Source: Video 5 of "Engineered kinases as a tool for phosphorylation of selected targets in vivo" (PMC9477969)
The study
The authors fuse the constitutively active kinase domain of Drosophila Rok (N-Rok) to small binders of fluorescent proteins, to direct it to a tagged target in living fly embryos. The target here is Sqh::GFP, the tagged myosin II regulatory light chain.

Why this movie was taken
It compares two N-Rok versions in dorsal closure, when the epidermis meets over a dorsal hole covered by amnioserosa. Dorsal views; green, Sqh::GFP; magenta, mCherry-nls, nuclei of the engrailed domain (posterior part of each segment), where the kinase is expressed. Top left: control, no kinase. Top right: N-Rok::dGBP1 (nanobody designed to be degraded without GFP) with Sqh::GFP. Bottom left: N-Rok::vhhGFP4 Vi (ordinary GFP nanobody, random genomic insertion) with Sqh::GFP. Bottom right: N-Rok::dGBP1 without Sqh::GFP, so magenta only. One frame per 10 min, printed clock 0 to 300 min; 40× objective; scale bar 50 µm.

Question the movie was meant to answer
Does expressing either kinase change Sqh::GFP distribution or the course of dorsal closure, and does any effect depend on the GFP target?

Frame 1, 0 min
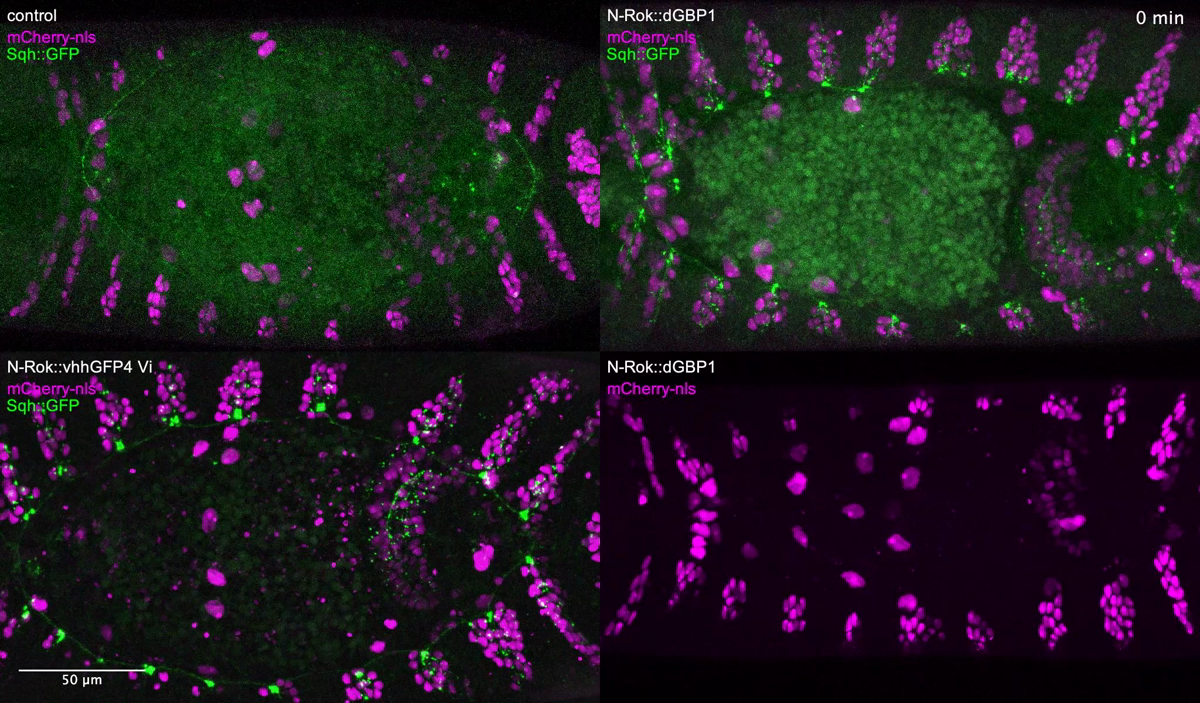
Dorsal closure is under way in four fly embryos, where two epidermal flanks must meet over a hole covered by the amnioserosa. In wild-type embryos, pulsed contraction of amnioserosa cells and an actomyosin cable along the epidermal leading edge pull the flanks together, and they then zip from the two ends. Rok phosphorylates Sqh, which switches on myosin II motor activity and favours filament assembly. Here constitutively active N-Rok should meet Sqh::GFP only where the engrailed driver is on, so the unmarked epidermal cells between stripes serve as internal controls.

All four embryos are still open, with striped epidermis flanking a wide gap. The scattered large mCherry nuclei in the gap probably belong to amnioserosa cells that also express the driver; the granular glow beneath is probably largely yolk autofluorescence. In the control, Sqh::GFP traces a fine cable along the epidermal margin, clearest near the ends of the opening. With either kinase, Sqh::GFP is already gathered into bright clumps in the mCherry stripes, especially at their leading-edge ends, while a thin cable persists between stripes, clearest in the vhhGFP4 embryo. This suggests that targeted kinase drives local myosin assembly, before any closure defect can be judged. The embryo lacking Sqh::GFP reports nuclear positions only, testing whether N-Rok::dGBP1 is harmless without its target.

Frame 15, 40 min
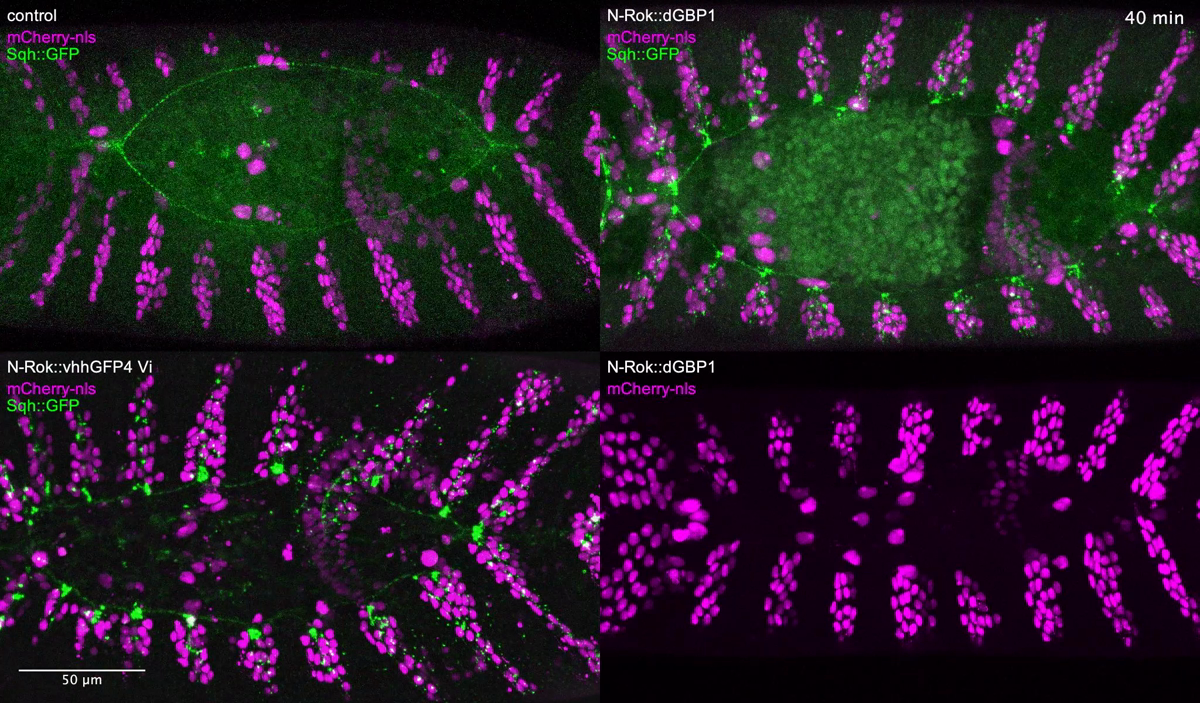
All four embryos carry on closing, so neither N-Rok version has stalled the process in this interval. In the control, the flanks advance and corners form at both ends, turning the opening into an eye shape bounded by an almost continuous, beaded Sqh::GFP cable; the shortening from the ends fits zipping. Its mCherry stripes lengthen toward the midline, probably because epidermal cells stretch dorsoventrally as more flank moves into view.

With either kinase, Sqh::GFP clumps persist and travel with the stripe ends, joined by thin cable segments across unmarked cells. Myosin therefore stays locally over-assembled, yet the edge still transmits enough force to advance. The vhhGFP4 gap narrows by roughly half, the dGBP1 gap less, but starting stages differ, so this is not yet evidence of delay. Without Sqh::GFP, stripes also converge. The posterior crescent of nuclei, also present without kinase, is probably underlying hindgut, which expresses engrailed.

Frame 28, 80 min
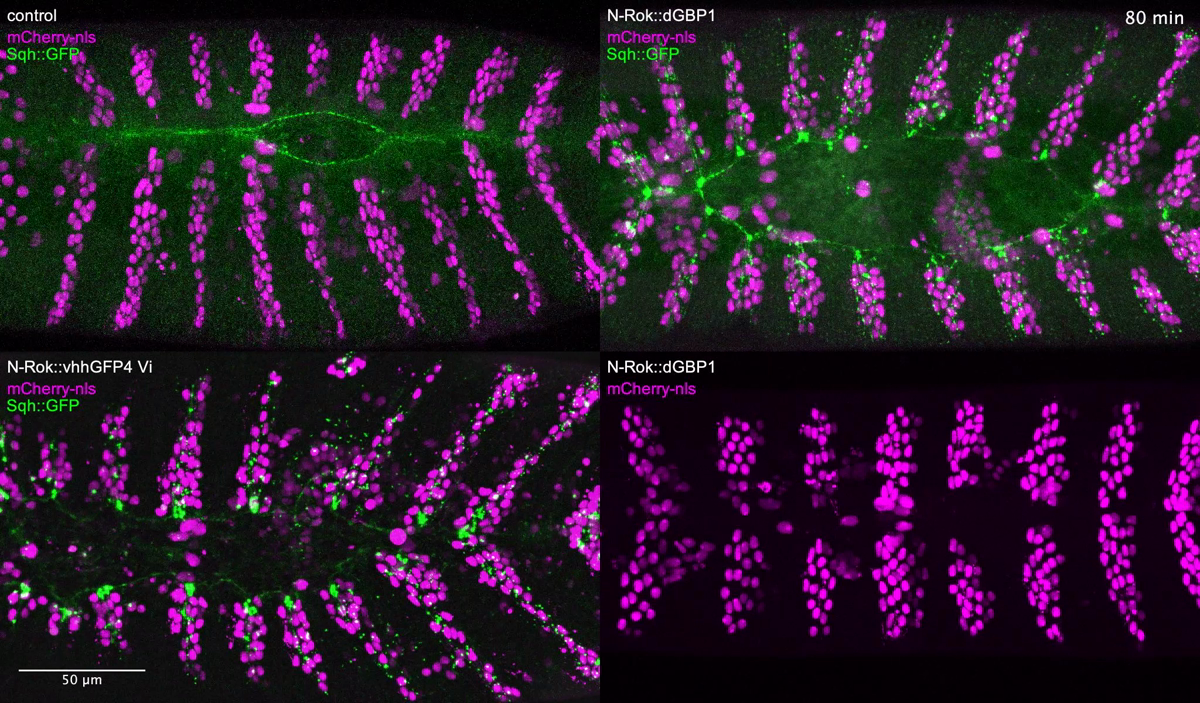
The control epidermis now enters fast zipping: canthi advance from both ends, shortening its opening from about 150 to 50 µm and narrowing it from about 65 to 20 µm. Sqh::GFP remains in a smooth cable around the hole and along the new midline seam, where the former leading edges meet.

The N-Rok::dGBP1 embryo with Sqh::GFP zips more slowly. Its opening was only slightly wider than the control's at 40 min but longer, and it shortens from about 190 to 155 µm while its gap is still about 45 µm wide. That is about 1 µm per minute against more than 2 in the control. Sqh::GFP is strong at the anterior canthus and in stripe-end clumps, with more puncta inside stripes, so uneven tension may hinder zipping. The vhhGFP4 gap also narrows, but its cable is faint and its margin ragged.

Without Sqh::GFP, the flanks draw close and opposing stripes align, the posterior ones already meeting. Amnioserosa nuclei fade and small mCherry fragments appear, probably reflecting internalisation and death. Near-normal closure suggests the slow zipping needs the GFP target, though one embryo per condition leaves staging differences possible.

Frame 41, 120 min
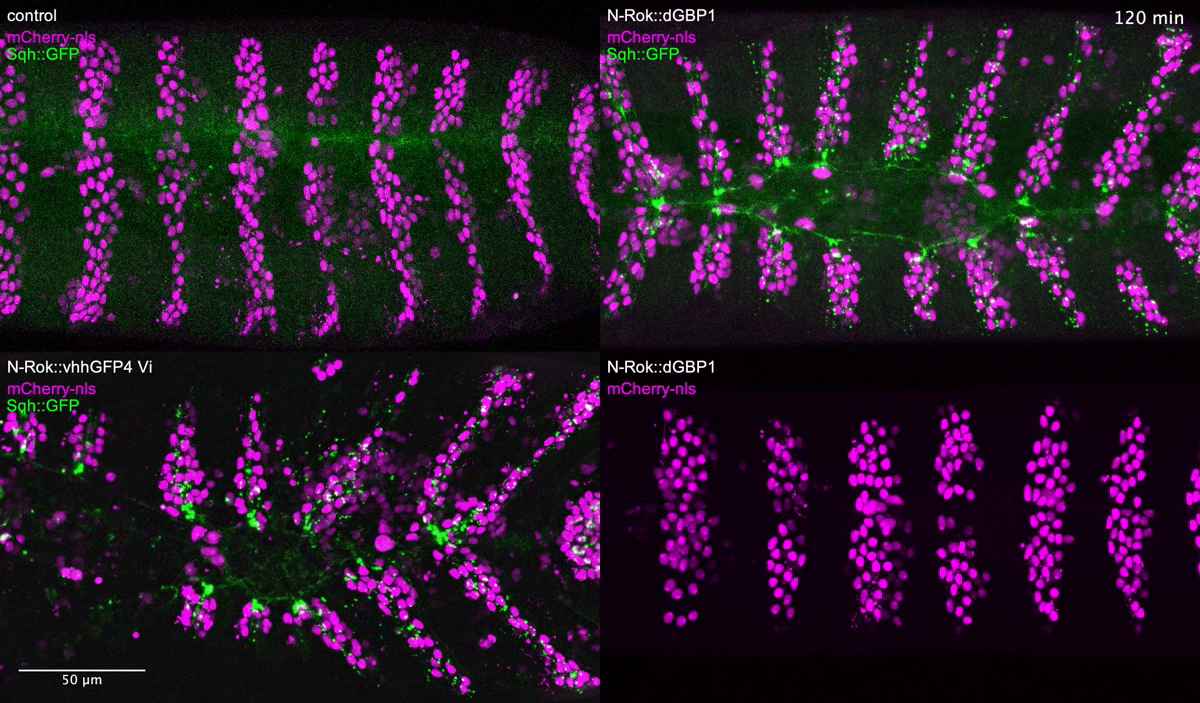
The control embryo finishes dorsal closure. Its small eye-shaped opening is sealed by 100 min, and by 120 min the sharp Sqh::GFP cable has become a diffuse midline band, except for a thin line where the hole sealed last, as expected once fused leading edges no longer need a tensile cable. Opposing engrailed stripes now align across the seam.

The N-Rok::dGBP1 embryo with Sqh::GFP is still zipping, but slowly: its opening shortens to roughly 120 µm and narrows to about 35 µm. Dense Sqh::GFP at both canthi and stripe-end clumps shows that excess assembled myosin does not speed closure.

In the vhhGFP4 embryo, closure reverses anteriorly. Both anterior margins draw back from the midline: the gap between them is about 35 µm at 80 min, already a little wider by 90 min and about 55 µm by 110 min. At 120 min one flank has left view with its cable and stripes, and the opposite stripe ends have retreated about 15 µm, while the posterior canthus holds. Uneven tension has probably torn the margins or their amnioserosa attachment.

Without Sqh::GFP, amnioserosa nuclei largely disappear and most stripes become continuous columns, though one keeps a midline break. The seam itself is unlabelled, but near-complete closure strengthens the case that the defect requires the GFP target.

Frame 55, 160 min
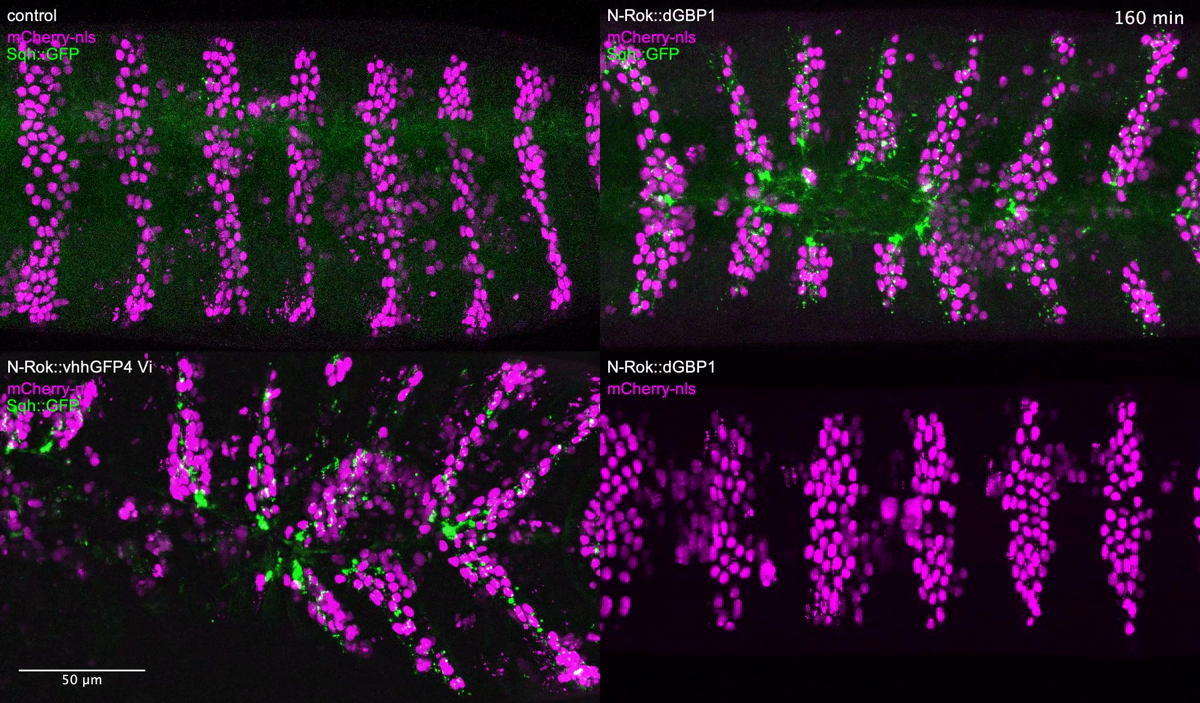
The N-Rok::dGBP1 embryo with Sqh::GFP keeps zipping from both ends long after the control has sealed. Its opening shortens from about 120 to 65 µm, and opposing stripes beyond the canthi join into columns. The hole becomes blunt and almost rectangular, with Sqh::GFP clumps at its corners, so contractile force is probably concentrated in the kinase stripes, slowing closure without blocking it.

The vhhGFP4 epidermis fails more severely, and its tear spreads backward. On the flank that had already withdrawn, the next stripe shrinks to a few nuclei by 130–140 min and is gone by 150 min, while its partner across the midline is left isolated. The remaining flanks behind it pucker into a Sqh::GFP-rich focus from which stripes radiate. The small hole thus vanishes by collapse, not orderly seam formation, probably because a torn margin recoils or is pulled in by over-contractile cells.

Without Sqh::GFP, the last midline break in the stripes fills, further supporting target dependence. Blurred, large nuclei shift posteriorly relative to the stripes, probably in internal tissue moving beneath the sealed epidermis. Smeared nuclei at 160 min suggest embryo movement during the scan, possibly muscle twitching. The control stays closed.

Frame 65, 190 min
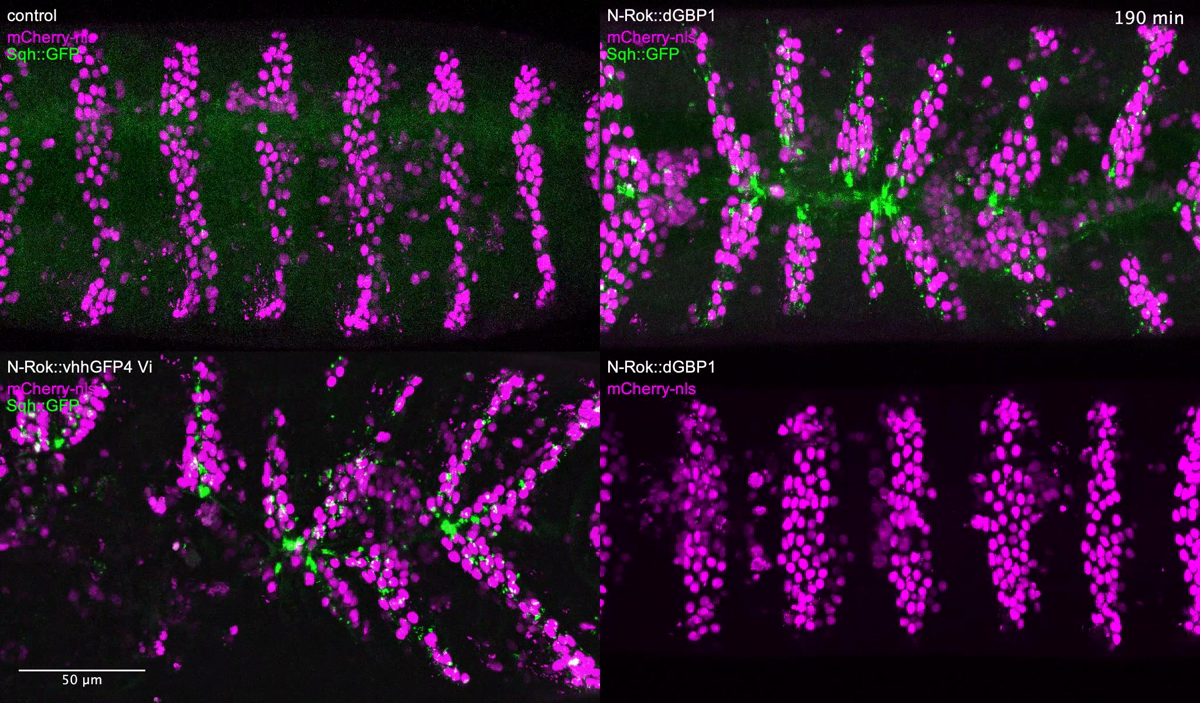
The N-Rok::dGBP1 embryo with Sqh::GFP reaches the end of its delayed closure, now more by narrowing than by zipping. Its opening falls from about 25 µm wide to a thin slit by 190 min, while still running roughly 50 µm between the Sqh::GFP-rich canthi. Opposing stripe ends, each capped by a myosin clump, approach across it. The over-assembled myosin probably still pulls the flanks inward while its uneven tension hinders seam formation; whether the slit has fused is unclear.

The vhhGFP4 embryo does not recover. Its scattered Sqh::GFP clumps draw together into a compact focus with stripes radiating from it, as expected of sustained over-contraction, and the missing anterior flank does not return.

In the control, stripes shift anteriorly, most in anterior segments, so segments spread apart; head involution probably pulls the sealed epidermis forward. Without Sqh::GFP, intact stripes also drift anteriorly, suggesting N-Rok::dGBP1 alone leaves later morphogenesis largely undisturbed.

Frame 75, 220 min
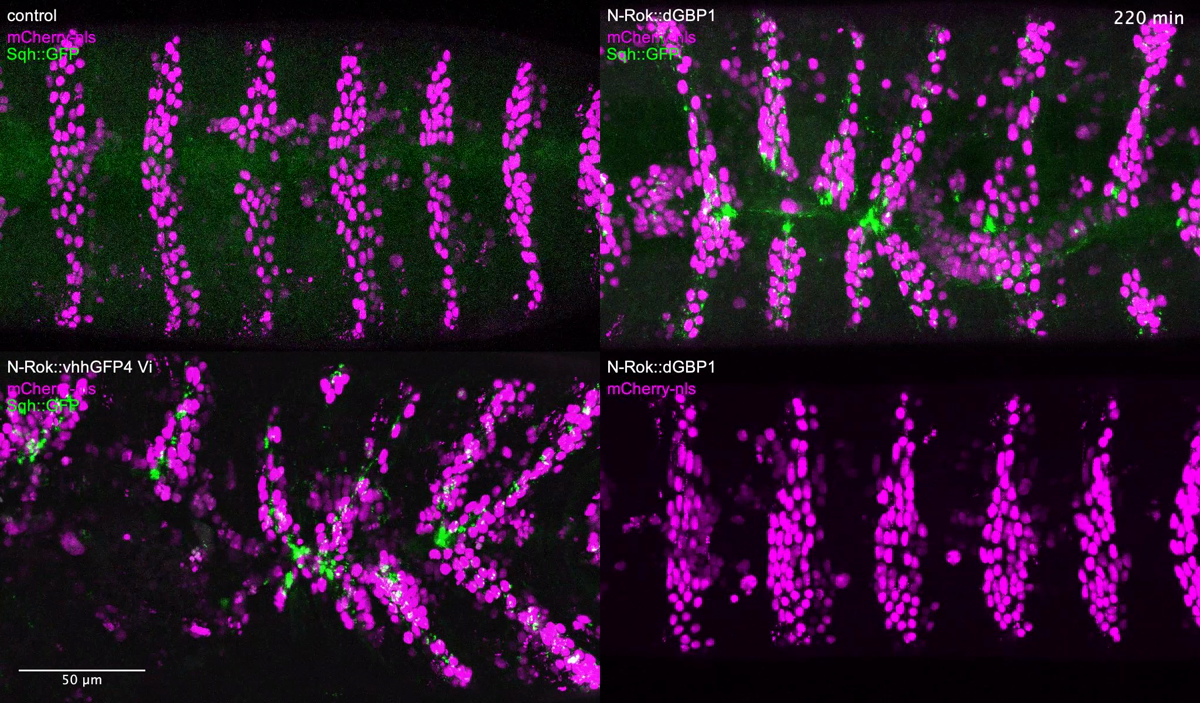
The N-Rok::dGBP1 embryo with Sqh::GFP stalls at the last step of closure. Its slit has become one thin Sqh::GFP line, but the two myosin-rich canthi do not approach: their spacing grows from about 50 to 58 µm, so zipping has stopped and the line is being stretched. Opposing stripe tips still face each other roughly 25 µm apart, with one large mCherry nucleus between them, probably a remaining amnioserosa cell. At the posterior canthus, two neighbouring stripes from one flank meet one from the other in an inverted Y instead of aligned columns, so over-contractile cells probably pucker the tissue and hold the seam out of register. I cannot tell whether the line is fused. The hindgut, probably the posterior arc of blurred nuclei, extends and bends to one side beneath. Smeared nuclei at 200 min suggest this embryo, too, moved during a scan.

The vhhGFP4 epidermis stays puckered. Its anterior focus splits into several clumps, one lying about 10 µm nearer the posterior focus, but the main clump barely approaches it. The isolated anterior stripe swings further away by 220 min, so the wound remains open.

Control stripes drift up to 10 µm further anteriorly. Without Sqh::GFP, stripes stay continuous and drift less.

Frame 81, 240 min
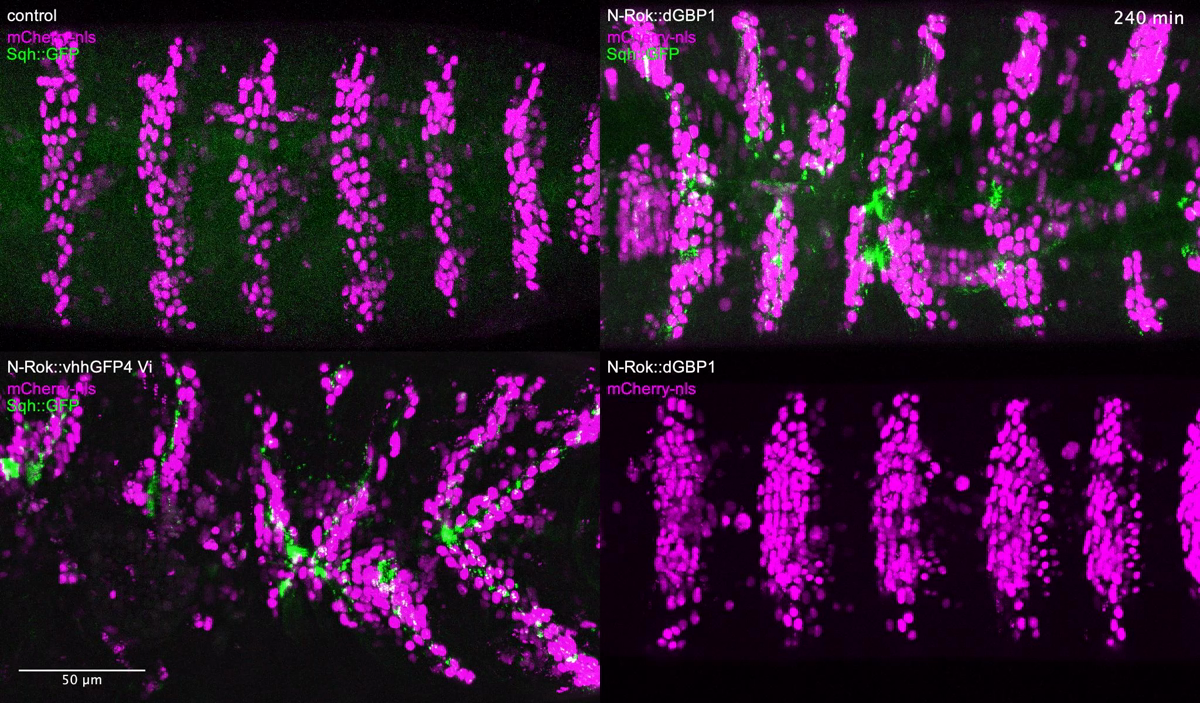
The embryos have probably begun sustained muscle twitching, which in other work starts in the last third of embryogenesis, after closure (PMC11175612), so body-wall movement now complicates the reading. In the N-Rok::dGBP1 embryo with Sqh::GFP, the Y-shaped posterior canthus persists through 230 min, but at 240 min its single myosin clump appears as two about 20 µm apart. Clumps in neighbouring stripes are paired with similar spacing and nuclei are smeared, so the embryo probably rolled during the scan and was recorded twice; a rupture cannot be excluded. Zipping does not resume. The anterior canthus instead moves forward with its stripe, so the canthi spread from about 58 to 70 µm, and the Sqh::GFP line between them fades without vanishing.

Without Sqh::GFP, stripes abruptly look broader and crowded at 240 min, probably for the same reason rather than from cell division, yet they stay continuous across the midline. The control also stays sealed; nuclei crowd its midline at 230 min, then spread again.

The vhhGFP4 wound stays open. Its myosin foci persist, with no clear further approach, and Sqh::GFP gathers brightly in the detached anterior flank, so over-assembly continues even there.

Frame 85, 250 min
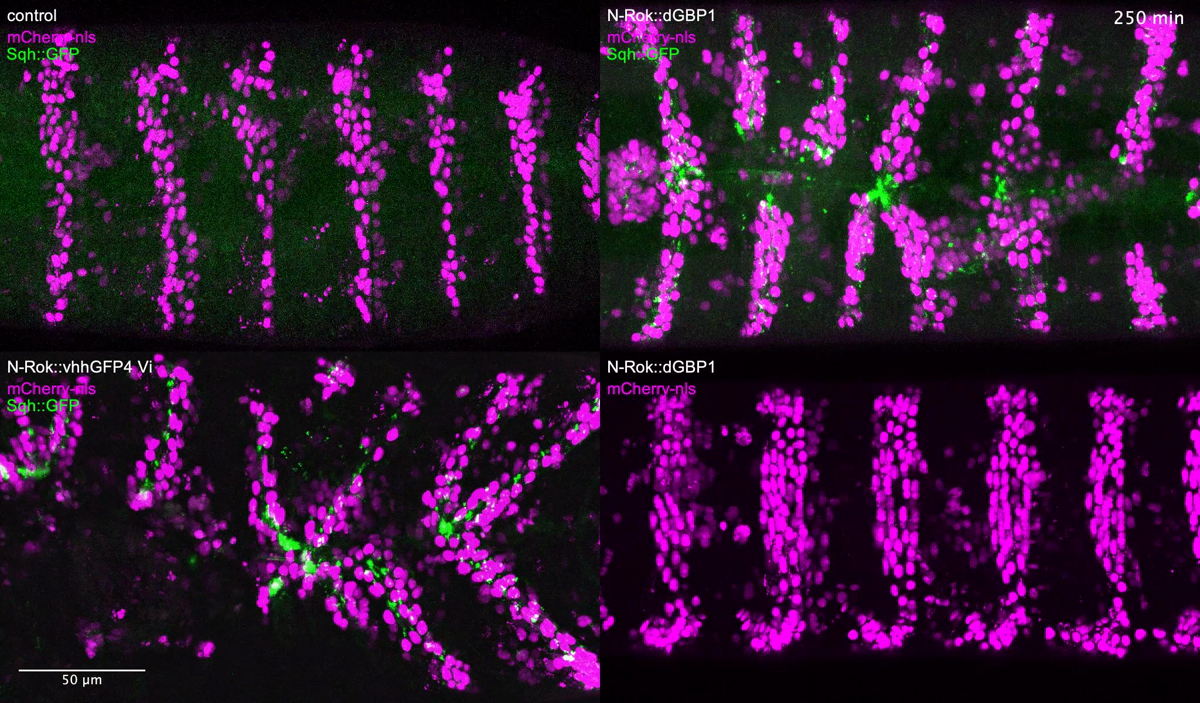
The delayed N-Rok::dGBP1 embryo with Sqh::GFP has not ruptured: the paired myosin clumps at its posterior canthus are one again at 250 min. This strongly favours the earlier reading that it rolled during the scan. The canthi have spread further, to nearly 80 µm apart, and the opposing stripe tips between them still do not meet. The midline is therefore stretching lengthwise, probably as the anterior epidermis is drawn forward, rather than zipping under its persistent myosin clumps.

The embryo without Sqh::GFP is clearly moving too. One distinctive pair of isolated nuclei now appears twice, about 35–40 µm apart, so its dense stripes partly reflect repeated imaging. Clusters at one lateral edge are probably flank cells rolled into view. Its stripes remain continuous, consistent with a sealed epidermis and probably working muscles.

The vhhGFP4 wound stays open, both foci hold, and Sqh::GFP in the detached anterior flank forms a curved band at a stripe tip, probably where contractile cells curl the free edge. The control stays sealed; its slimmer stripes may reflect tissue stretching or rolling.

